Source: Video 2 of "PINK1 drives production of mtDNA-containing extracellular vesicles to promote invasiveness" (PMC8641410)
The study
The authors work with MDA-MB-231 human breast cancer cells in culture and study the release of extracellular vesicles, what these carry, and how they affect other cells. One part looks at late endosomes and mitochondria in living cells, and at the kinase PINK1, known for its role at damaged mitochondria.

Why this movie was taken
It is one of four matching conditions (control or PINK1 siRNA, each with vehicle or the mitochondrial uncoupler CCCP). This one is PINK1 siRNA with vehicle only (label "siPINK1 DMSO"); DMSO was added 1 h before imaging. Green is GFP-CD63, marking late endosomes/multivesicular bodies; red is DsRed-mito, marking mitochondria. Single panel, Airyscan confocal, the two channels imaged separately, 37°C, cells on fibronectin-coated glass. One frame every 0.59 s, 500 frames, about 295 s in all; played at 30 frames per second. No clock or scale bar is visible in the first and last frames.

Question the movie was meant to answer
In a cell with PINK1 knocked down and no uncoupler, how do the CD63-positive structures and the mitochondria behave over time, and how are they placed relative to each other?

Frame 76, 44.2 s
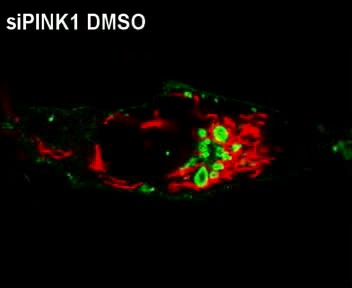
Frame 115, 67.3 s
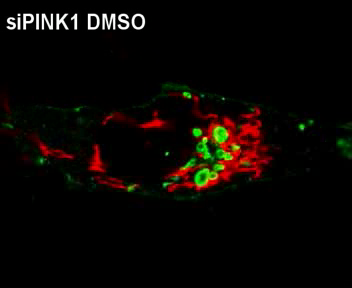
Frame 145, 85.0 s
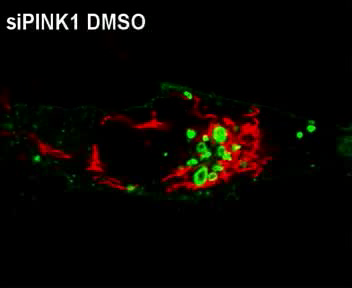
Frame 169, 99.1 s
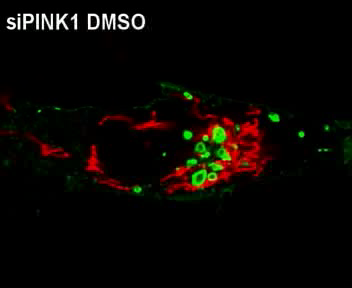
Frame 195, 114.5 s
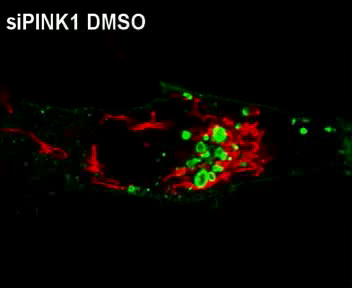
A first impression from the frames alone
A few small late endosomes keep mixed CD63 and DsRed-mito signal while most large rings are CD63 only. Seen: the same few small bodies have a mixed-signal rim or body in most sampled frames from about 25 to 220 s, with the centre of the small ring still dark; the lower large endosome touching that ring has an almost purely CD63 rim. The ring's mixed look fades after about 240 s. Established: late endosomes can receive mitochondrial material, for example through mitochondria-derived vesicles or mitophagy, and DsRed proteins resist lysosomal breakdown. Inference: a subset could carry mitochondrial protein, or be tightly wrapped by a mitochondrion, even with PINK1 depleted. The notes mention mixed borders but not that they stay with particular endosomes. Overlap in depth, blur and video colour sampling are serious alternatives, especially inside the dense mass.

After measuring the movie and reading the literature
Yellow endosomes look like mitochondrial contact or overlap
In one cell, three small endosomes show mitochondrial colour for minutes, but in two of them it sits mainly on the side facing a mitochondrion, which fits contact or optical overlap better than mitochondrial cargo inside them.

What cannot be settled comes first. There are no raw channels or depth sections, so whether the red lies inside an endosome is untested. My test of video compression as the whole cause came out against it, and the co-movement test failed its own control.

Three of three named small CD63 bodies, in one cell, do show mixed colour. Over frames 43-374 their median red/green ratios are 0.55 (small ring), 0.56 (ball) and 0.71 (elongated body), against 0.16 for the lower large endosome and 0.03 for a body away from mitochondria. The size contrast is not clean: the upper large endosome reaches 0.51 early. Ring and ball are mixed in only about 60% of samples. The ring does not fade late; the elongated body does, to 0.40, while its red surroundings hardly change.

For ring and ball the red is one-sided. The ring's ratio is above 1 at its lower and lower-right edge and 0.24 on its left; the ball's is 1.18 at the top and about 0.4 below. The paper's sharper still, near frames 228-230, shows a mitochondrion pressed to the ring's lower side and another beside the ball. Mixed bodies are commoner where surrounding red is high in four of four movies, including controls. Contact or optical overlap explains this best. The authors already report and count mitochondria-endosome contacts in these cells, averaging about 70 s.

Several measurements pull the other way. Rim red exceeds red outside on several sides of the ring, at the ball's top and around the elongated body, and luma indicates real red at these pixels. A simulation with the movie's own geometry, but no red on the bodies, gave only 0.03-0.15, whereas a generic scene gave up to 0.50 on average. Hence I no longer call this a compression artefact, although the original encoder is unknown. The still cannot decide either: its pure green is already yellowish, so moderate mixing would be hard to see. Only the elongated body is clearly yellow there.

Cargo therefore remains possible, about 12% for at least one body, with the elongated body and the ball at 195-250 s the candidates. PINK1-independent vesicle delivery to lysosomes is reported in another cell type, so even this would not be a new principle. With one cell per condition nothing can be said about PINK1. Raw two-channel z-stacks and a second mitochondrial marker would decide. Verdict: mixed pixels partly confirmed, cargo unproven, ordinary contact or overlap most likely.

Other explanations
1) Mitochondrial protein inside the endosome: about 12% for at least one of the three. For: elongated body mixed all round and yellow in the still; ball at frames 331-427 has R 119-160 against 48-64 outside. Against: one-sided red on ring and ball, red lost from the persisting elongated body.
2) Wrapping by a mitochondrion: about 10%. For: ring rim red above outside red on N, NE, NW. Against: W side 0.24; still shows a mitochondrion on one side only.
3) Video colour spread as the main cause: about 15%. In a generic scene false R/G reached means of 0.18-0.30 for rings and 0.21-0.50 for balls, but with this movie's own geometry and no red on the bodies, five encodings gave only 0.04-0.06 ring, 0.03-0.15 ball, 0.05-0.09 elongated, with luma too low. The original encoder is unknown and source blur was not re-created, so a contribution is possible.
4) Bleed-through: unlikely, left body 0.03; Methods say channels were imaged separately.
5) Movement between channel acquisitions: cannot easily last minutes on near-stationary bodies.

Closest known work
PMC8641410 (source, passages and Fig. 5 opened) is nearest: same cell, same labels, contacts of about 70 s counted per mitochondrion. Differs: it does not follow single endosomes or mixed colour. Left as new: only that three bodies in one cell are repeatedly mixed over minutes, which does not establish cargo. PMC12242855 (passages opened): PINK1-knockout SH-SY5Y cells still form MDVs that reach LAMP1 compartments; different cells and markers. PMC8009912 (passages opened): Snx9-dependent MDVs contribute matrix/inner-membrane proteins to EVs; no matching CD63 live imaging in the passages read. PMC7265236 and PMC5670236: search openings only, not opened (Parkin-dependent MDV trafficking; super-resolution lysosome-mitochondrion interactions).

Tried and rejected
My first reading, that video colour spread is the main cause and the still is decisive, is withdrawn: the geometry-matched encoding did not reproduce it, and the still's colours are insensitive in the needed range. An earlier generic simulation gave ring and ball 0.09-0.18; a check gave more but did not separate small from large rings. Co-movement (ring 0.10/0.22, ball 0.18/0.46, elongated 0.46/0.00 in x/y) is unusable because the left body, with almost no red, gives 0.62/0.36. Rim-to-outside sector correlation (0.62-0.76) is 0.66 in the lower large endosome too, so it does not discriminate. Automatic tracks jumped to the neighbour, replaced by hand keyframes. Figure pixels were not available to scripts. First frame match used a wrong window, redone in a check. No repeated frames or jumps; mean red falls from 11.2 to 7.8.

